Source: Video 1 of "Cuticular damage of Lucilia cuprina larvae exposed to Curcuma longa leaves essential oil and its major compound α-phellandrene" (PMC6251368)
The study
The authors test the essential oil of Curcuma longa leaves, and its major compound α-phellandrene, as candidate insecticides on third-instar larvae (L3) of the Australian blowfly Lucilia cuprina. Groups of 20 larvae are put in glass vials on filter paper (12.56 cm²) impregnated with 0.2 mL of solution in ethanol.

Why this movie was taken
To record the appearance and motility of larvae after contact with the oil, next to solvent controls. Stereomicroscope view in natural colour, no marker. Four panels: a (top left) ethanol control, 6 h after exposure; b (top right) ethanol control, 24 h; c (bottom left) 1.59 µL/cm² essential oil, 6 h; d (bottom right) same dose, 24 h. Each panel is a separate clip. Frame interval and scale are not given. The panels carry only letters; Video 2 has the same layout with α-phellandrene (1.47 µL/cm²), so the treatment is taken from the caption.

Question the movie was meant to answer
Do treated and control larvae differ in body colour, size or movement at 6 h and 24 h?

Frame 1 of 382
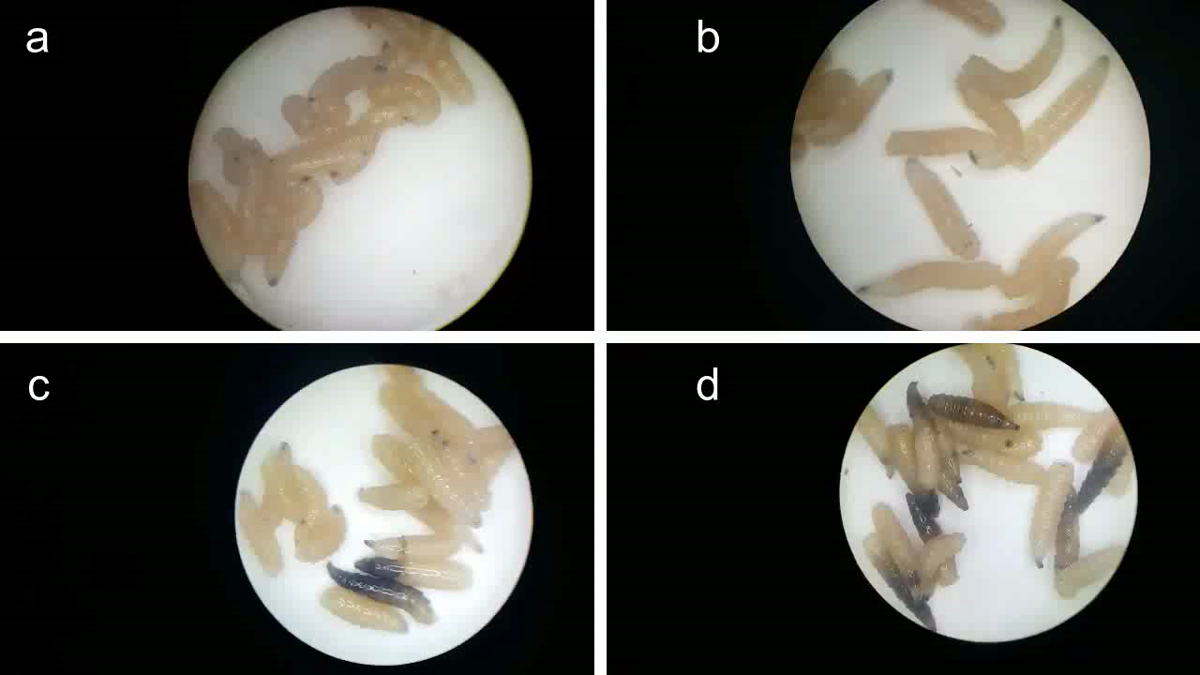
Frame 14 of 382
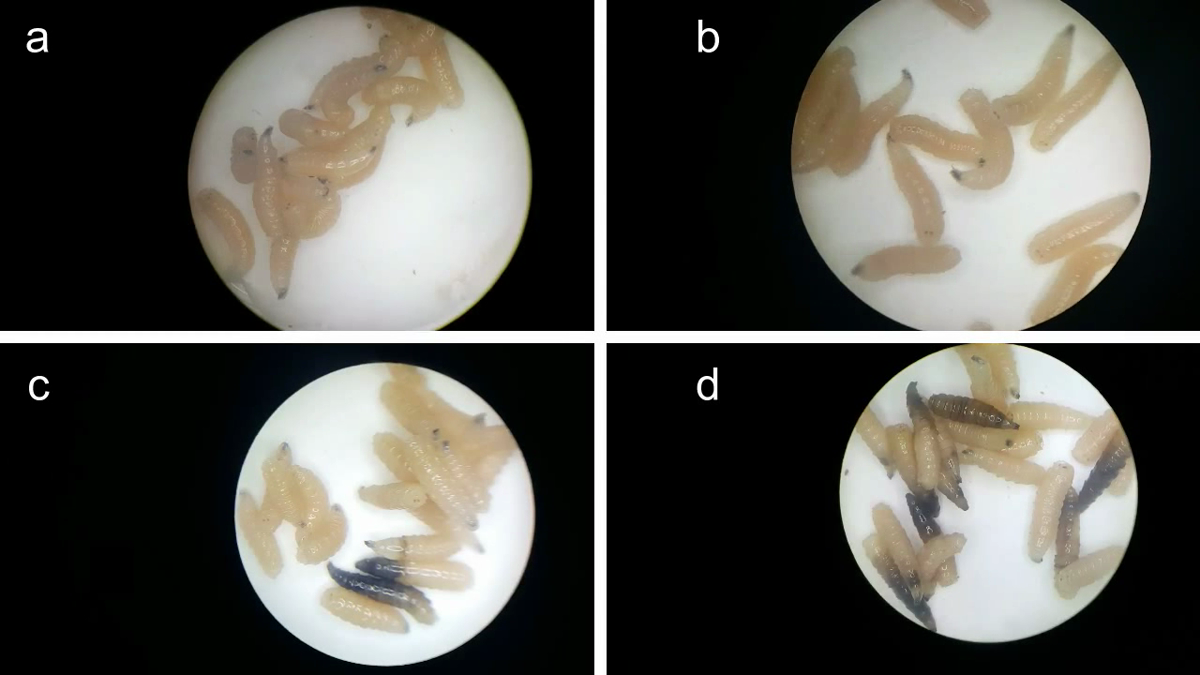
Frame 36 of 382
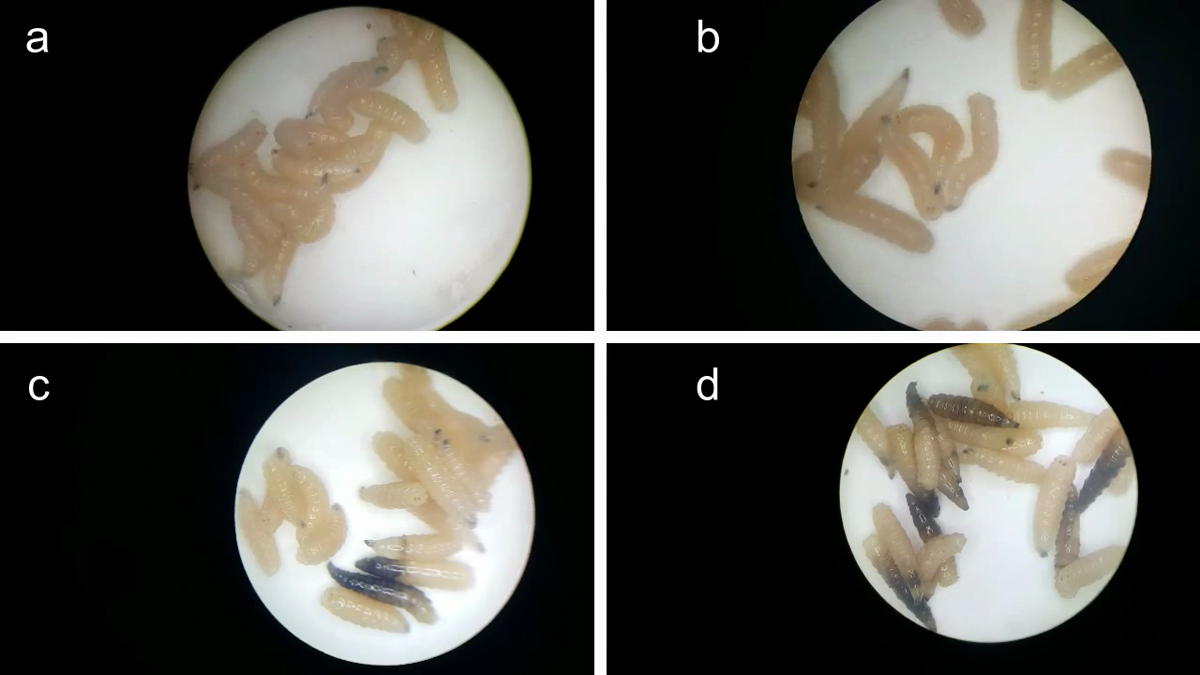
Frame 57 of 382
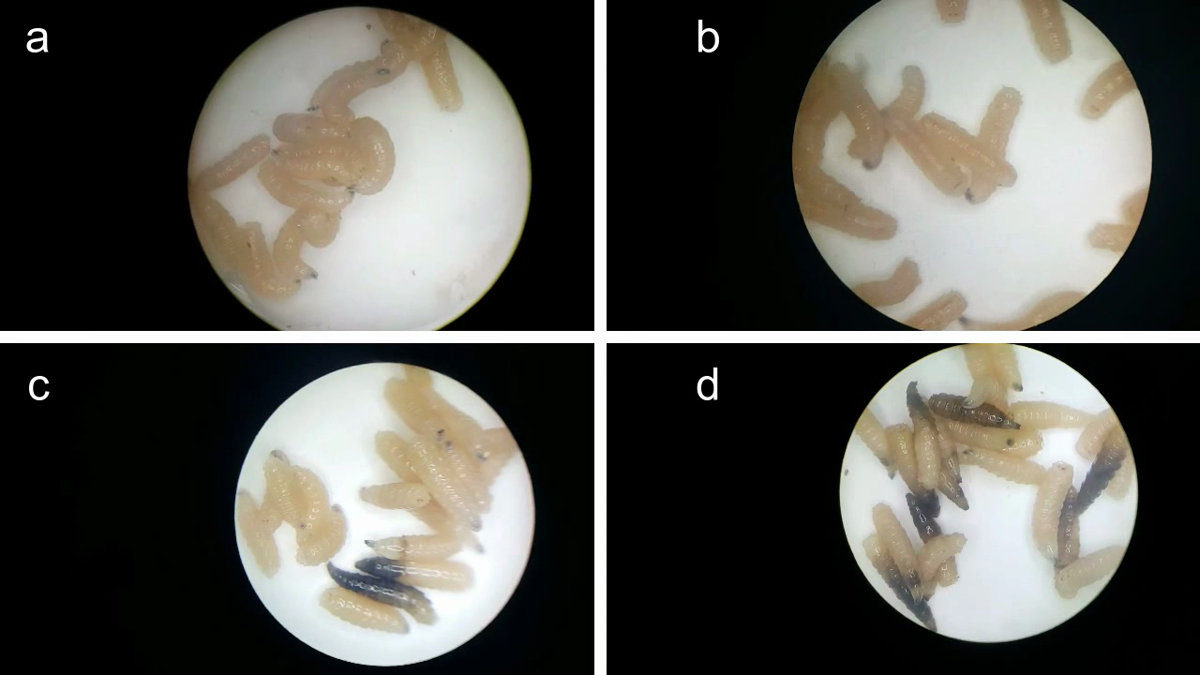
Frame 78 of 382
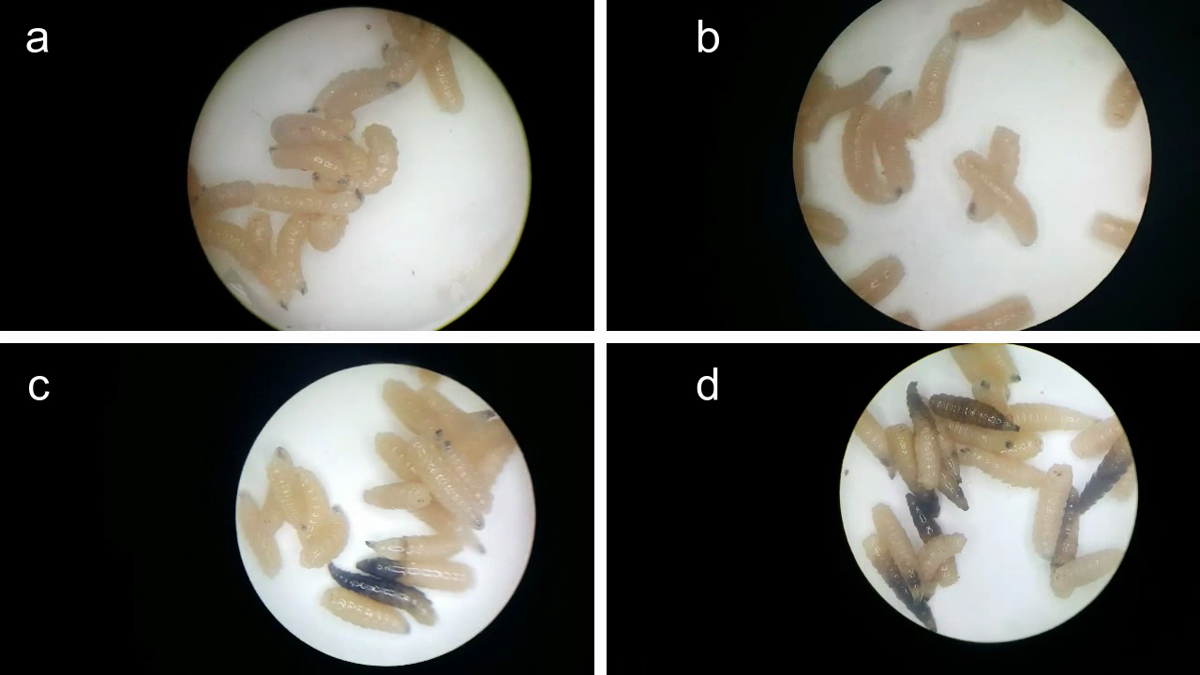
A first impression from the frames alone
Bending and head-sweeping survive while the crawling cycle is lost. Seen: one 24 h larva bends into a C (about frames 186-196), opens, bends to the other side (about 284-298), curls again (about 338-349) and opens again, with its tail nearly in place. A 6 h edge larva repeatedly sweeps its front end without advancing. Controls combine both actions, and one casts while its tail creeps forward (about 262-284). Established: in Drosophila larvae, turns use one-sided contraction of front segments and crawling uses tail-to-head waves. Inference: the oil may disable wave generation or propagation before it disables front-segment bending. A deep C to either side makes simple muscle weakness less likely. Poor hook grip or crowding could still prevent travel.

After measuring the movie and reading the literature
Oil-treated maggots bend in place, barely travel
Two treated maggots, one left for a day on turmeric-leaf oil and one on its main ingredient, swing their front ends from side to side with little or no travel, but the film cannot show whether the crawling rhythm itself has been lost.

The tests that would show a lost crawling wave (known frame rate, isolated larvae, segment-by-segment waves, nerve or muscle recording) cannot be run on these clips. The one wave measure tried did not recover a clean stride even in a fast control larva. The mechanism is therefore untested.

Blowfly larvae move by waves of contraction from tail to head, and between runs they swing the front end. The reader saw a larva 24 h on turmeric-leaf oil doing only the second and proposed that the oil disables crawling waves before bending.

The bending is seen, in 2 of 2 larvae measured for it, one per treated 24 h panel. In the oil larva the line from tail to head tip swings 28 degrees one way (frame 186), 28 the other (284) and back (360) (head tips read by hand). After frame 136 its tail stays within about a tenth of a body length, and a dead cluster shows the picture is steady. The second larva, on alpha-phellandrene and uncrowded, casts both ways with its tail fixed. One 24 h control larva's tail advances 0.8 body length in 25 frames, but frame intervals are unknown, and at least one 6 h control larva stays put.

The claim of a lost cycle is not supported. Early in the clip the oil larva shortens by about 15% and partly re-extends, and its tail shifts a fifth of a body length headward between frames 31 and 136. Against calling this a crawl, the shift partly reverses by frames 211-301 and moving neighbours could have pushed it. Later headward skin movement is mixed with bending. In the alpha-phellandrene panel one measured larva travels about 0.4 body length; that treatment differs, so it does not show that oil-treated larvae crawl. The 6 h edge larva cannot be judged because its tail is hidden.

The best fit is graded loss of vigour or drive with long pause-and-cast periods, about 60%. Contact with neighbours may add to it in the oil larva but cannot alone explain the uncrowded one. Selective wave failure and rear muscle damage would look alike here.

The paper reports marked reduction of movement and recovery in some alpha-phellandrene larvae; it lists no figures or supplementary documents. The nearest article opened, PMC6657013, reports the same for another fly; PMC6612029 reports it for another oil. Separable crawling and turning is established in Drosophila. What is left is a small description from two hand-picked animals, with apparently the same control footage in both videos.

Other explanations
(1) Mechanical obstruction or poor grip: about 20%. For: the focal larva lies against a dead larva and touches others. Against as sole cause: the alpha-phellandrene caster has open paper ahead and still does not travel; grip on treated paper is untested.
(2) Selective loss of wave generation or propagation with bending spared (the reader's idea): about 10%. For: 2 of 2 larvae measured for casting bend both ways with little tail travel. Against: axial shortening and re-extension in the focal larva. Untested: waves themselves.
(3) Rear muscle or body-wall damage with a working front: about 10%. Deep bending argues against general weakness but does not test rear force. Cannot be told from (2) here.
(4) Drift or duplicated frames: rejected.

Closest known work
Nearest, opened in passages: PMC6657013, same oil, compound, doses and video layout in Cochliomyia macellaria, marked reduction of larval movement; differs in species and does not split bending from crawling. PMC6612029 (opened in passages): Tagetes oil on L. cuprina larvae, reduced then lost motility; no split. PMC4446794 (opened in passages): Drosophila turns and crawls use separable outputs; robo manipulation loses turns while waves persist, the opposite direction and genetic. PMC3156121 (opened in passages): peristalsis and head sweeping as two alternating programmes in healthy larvae. PMC6627951 (opened in passages): turmeric oil with pyrethroids tested on adult flies. PMC3247229 and PMC4938655: not opened, search openings only. Left as new: only a description, in 2 larvae under 2 treatments, of casting with little travel.

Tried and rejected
Drift and duplicate-frame artefacts: rejected; the mmc3 d dead cluster does shift up to 2.6 px late in the clip, too little to explain 34 px of travel. Colour segmentation of the alpha-phellandrene caster merged it with its neighbour; discarded for template tracking. Black larva as drift reference: it moves or its template slides; replaced by the dead cluster. Segment-wave timing by optical flow: points slipped along the fast control larva, so no clean stride was recovered and the method cannot show absent waves; flow rows in treated larvae are therefore weak evidence too. 6 h edge larva: tail hidden.

